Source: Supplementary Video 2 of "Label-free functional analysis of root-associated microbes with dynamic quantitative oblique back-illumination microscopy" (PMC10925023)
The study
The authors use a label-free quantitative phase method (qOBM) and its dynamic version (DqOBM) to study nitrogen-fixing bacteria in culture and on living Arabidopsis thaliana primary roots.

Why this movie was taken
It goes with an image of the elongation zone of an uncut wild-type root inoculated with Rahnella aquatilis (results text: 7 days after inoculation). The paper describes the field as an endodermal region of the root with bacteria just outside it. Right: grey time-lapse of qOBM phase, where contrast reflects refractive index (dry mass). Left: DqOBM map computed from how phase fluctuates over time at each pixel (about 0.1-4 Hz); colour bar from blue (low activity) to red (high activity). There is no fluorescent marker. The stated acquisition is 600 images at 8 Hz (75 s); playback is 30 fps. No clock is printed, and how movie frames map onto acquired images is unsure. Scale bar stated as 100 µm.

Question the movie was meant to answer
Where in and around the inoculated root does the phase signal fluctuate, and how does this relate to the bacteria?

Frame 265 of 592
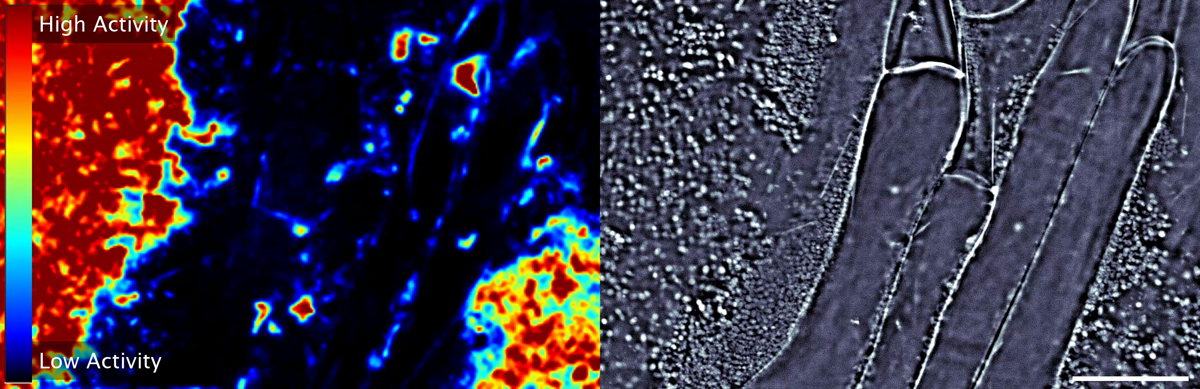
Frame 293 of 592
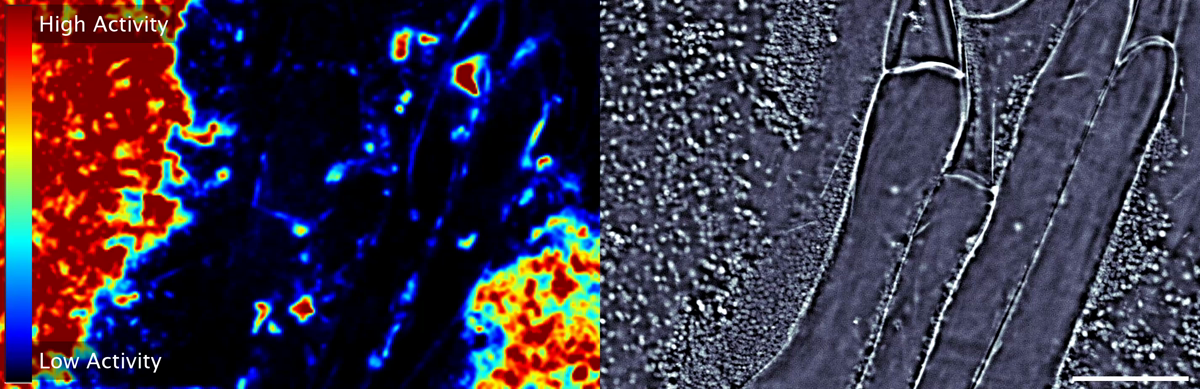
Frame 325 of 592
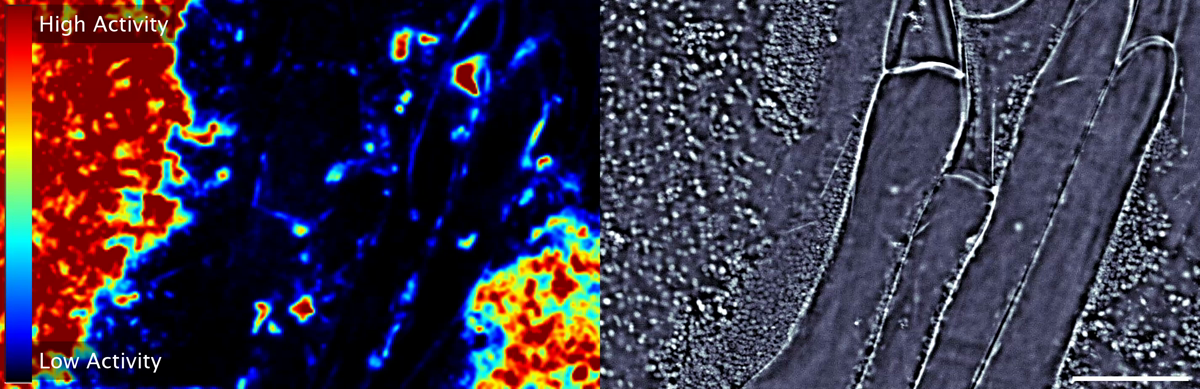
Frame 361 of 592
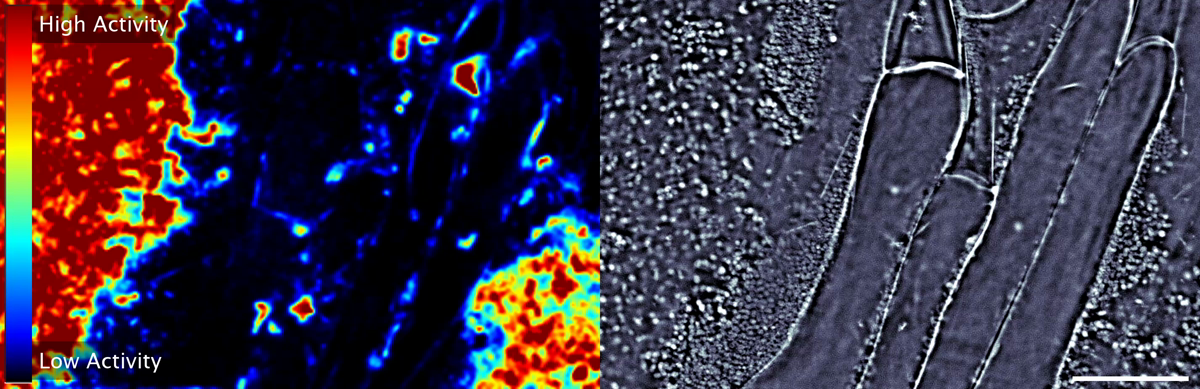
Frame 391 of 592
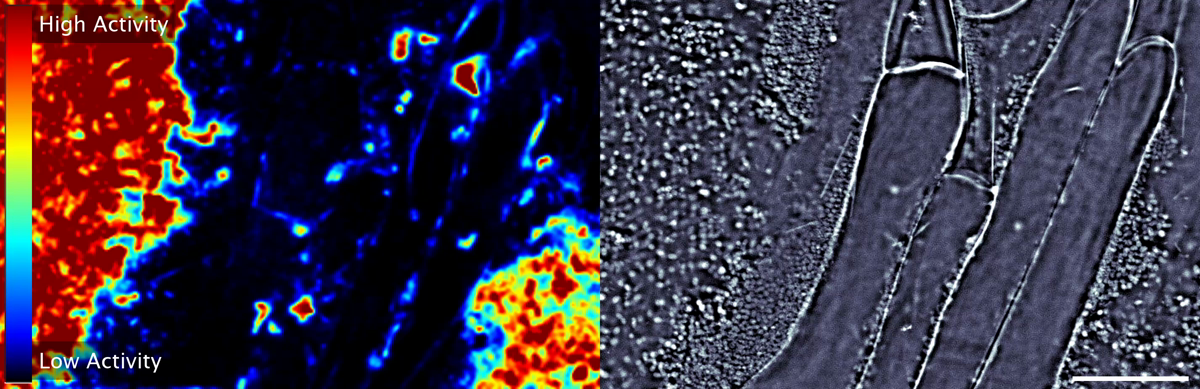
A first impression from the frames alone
A root-cell strand shortens and speeds up as it shrinks, then collapses to a bead that reaches the side wall. Seen: the strand moves about one bacterial width or less per interval at first, later about one and a half, shortens to a remnant, and its bead then crosses several widths within one interval. Known: transvacuolar strands remodel through actin and myosin. Inference: the acceleration suggests tension or membrane surface forces acting on a shrinking strand with falling drag, rather than a motor pulling at fixed speed. Both may act together.

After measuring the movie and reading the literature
A plant-cell strand swings; it does not collapse
In one root cell, a thread of material slides along a side wall and seems to shrink to a bead, but a faint thread still runs from the bead across the cell, and its sweep accounts for the largest saturated activity spot inside that root.

Living plant cells are mostly vacuole, crossed by threads of cytoplasm that actin and myosin rearrange. The first reader saw such a thread shorten, speed up and collapse to a bead, and proposed tension on a shrinking strand. What follows rests on one strand in one cell in one movie. No z-stack, marker or inhibitor exists, so depth, host identity and force are inferred.

The thread is real. It moves far beyond stage drift (at most 0.25 px), and no frames are spliced before the near-duplicates at the end. It starts branched; the side branch detaches and slides along the wall. The thread creeps at 0.04 px per frame, quickens to about 0.25 at frames 380-440, bursts to about 1.4 at 441-447 and settles near 0.6. Its in-focus part falls from about 35 to 5-9 px.

The collapse is not supported. A dim line still leaves the bead toward the opposite wall: it beats all 20 control sites in 40 of 41 overlapping windows from frame 404 to 524. It is nearly lost at 443-449, exactly when speed peaks. Its tilt is about -20 to -14 degrees before, unstable at 440-446, and +16 to +44 after. I infer that the strand pivots about a roughly fixed left end and partly leaves focus. Because the line is weakest at the switch, and two dim lines diverge just before, the bead may instead move onto a neighbouring strand. Either way, the bead slides on well past frame 455.

The proposed mechanics lack support. Speed and in-focus length correlate negatively in the selected stretch (rho -0.83, n=6 overlapping windows), as the reader noticed, and pooled (-0.45). Yet there is no such relation earlier and the sign reverses later, and in-focus length is not true length. Actomyosin transport is the ordinary explanation, untested here.

The useful by-product concerns the activity map. The largest saturated spot inside this root is the area the strand sweeps: peak time tracks row position with rho 0.99. The 15 other red blobs reach at most 0.73 in their best direction and 40 windows of outside bacteria at most 0.55. Slow autocorrelation does not separate strand from bacteria. The paper prints this spot in Figs 6K and S5 K without an arrow, while captions describe isolated dynamic areas in K as microbial. The arrowed spot behaves differently (0.65) and is not challenged.

No comparable sweep was seen in 3 other movies, though only Video 4 is a fair comparison. Strand remodelling is known (PMC4411111), so interest is low; what remains is one worked caution for label-free activity maps.

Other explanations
1. Tension or surface forces on a truly shrinking strand with falling drag (reader). For: rho -0.83 at 380-440, n=6 overlapping windows. Against: no negative relation before, reversed after; the dim line persists in 40 of 41 windows. A force on a strand of constant length is not excluded. Probability 0.1.
2. Junction exchange or zipper: the bead moves to a neighbouring strand. For: V of two dim lines at 424-437, loss at 449, angle jump and speed burst at 440-450. Against: continuous bead track; left end in about the same place. Can add to the pivot; 0.35 as a contributor.
3. Global focus drift. Against: walls stay sharp and the right end really moves about 90 px. 0.02.
4. Strand outside the cell, such as a filament. Against: it branches within the cell outline and ends at its wall; no z-stack, so not excluded. 0.05.
5. Splice or playback artefact: excluded for frames 1-572.

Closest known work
Nearest opened: PMC4411111 (passages), Arabidopsis: vacuoles have transient, highly mobile transvacuolar strands, sheets and bulbs; actomyosin is the current model for strand formation and dynamics. Same: kind of structure and remodelling. Differs: fluorescent tonoplast, no label-free root movie, no link to an activity map.
PMC9967756 (opened, passages): review; F-actin and myosin shape and support strands. Same: likely driver. Differs: no such event.
PMC1190192 (opened, passages): 3-D tonoplast in tobacco cells; strands cross the vacuole, stabilised by actin and rearranged by myosin. Differs: strand positions static there under stress.
PMC2504477 (opened, passages): myosin XI head marks actin in transvacuolar strands where organelles stream. Differs: no strand displacement.
Ruthardt 2005 (four-dimensional strand dynamics, tobacco BY-2), seen only in the reference list in a check, not read, is probably closer.
Left as new: only that one such strand produces one saturated spot in one published activity map.

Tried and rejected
One speed-length law for the whole track: rejected, sign changes. Bead as endpoint at 455: rejected. Drift or jumps: rejected. Calling this spot the strongest by SD: rejected, a spot at x 396-406, y 35-57 has SD 25.1; 'largest saturated spot inside the root' is used instead. Autocorrelation as a strand signature: fails. An organelle streak near frames 360-410: tracker locked on a static spot, no speed claimed. Fourth-bin null in a check is contaminated by the left wall and unused. Micrometre speeds not relied on: the bar is about 115 px for a stated 100 um, making bacteria about 4.4 x 3.1 um (5.0 x 3.5 px), so the bar is probably too large (inference).

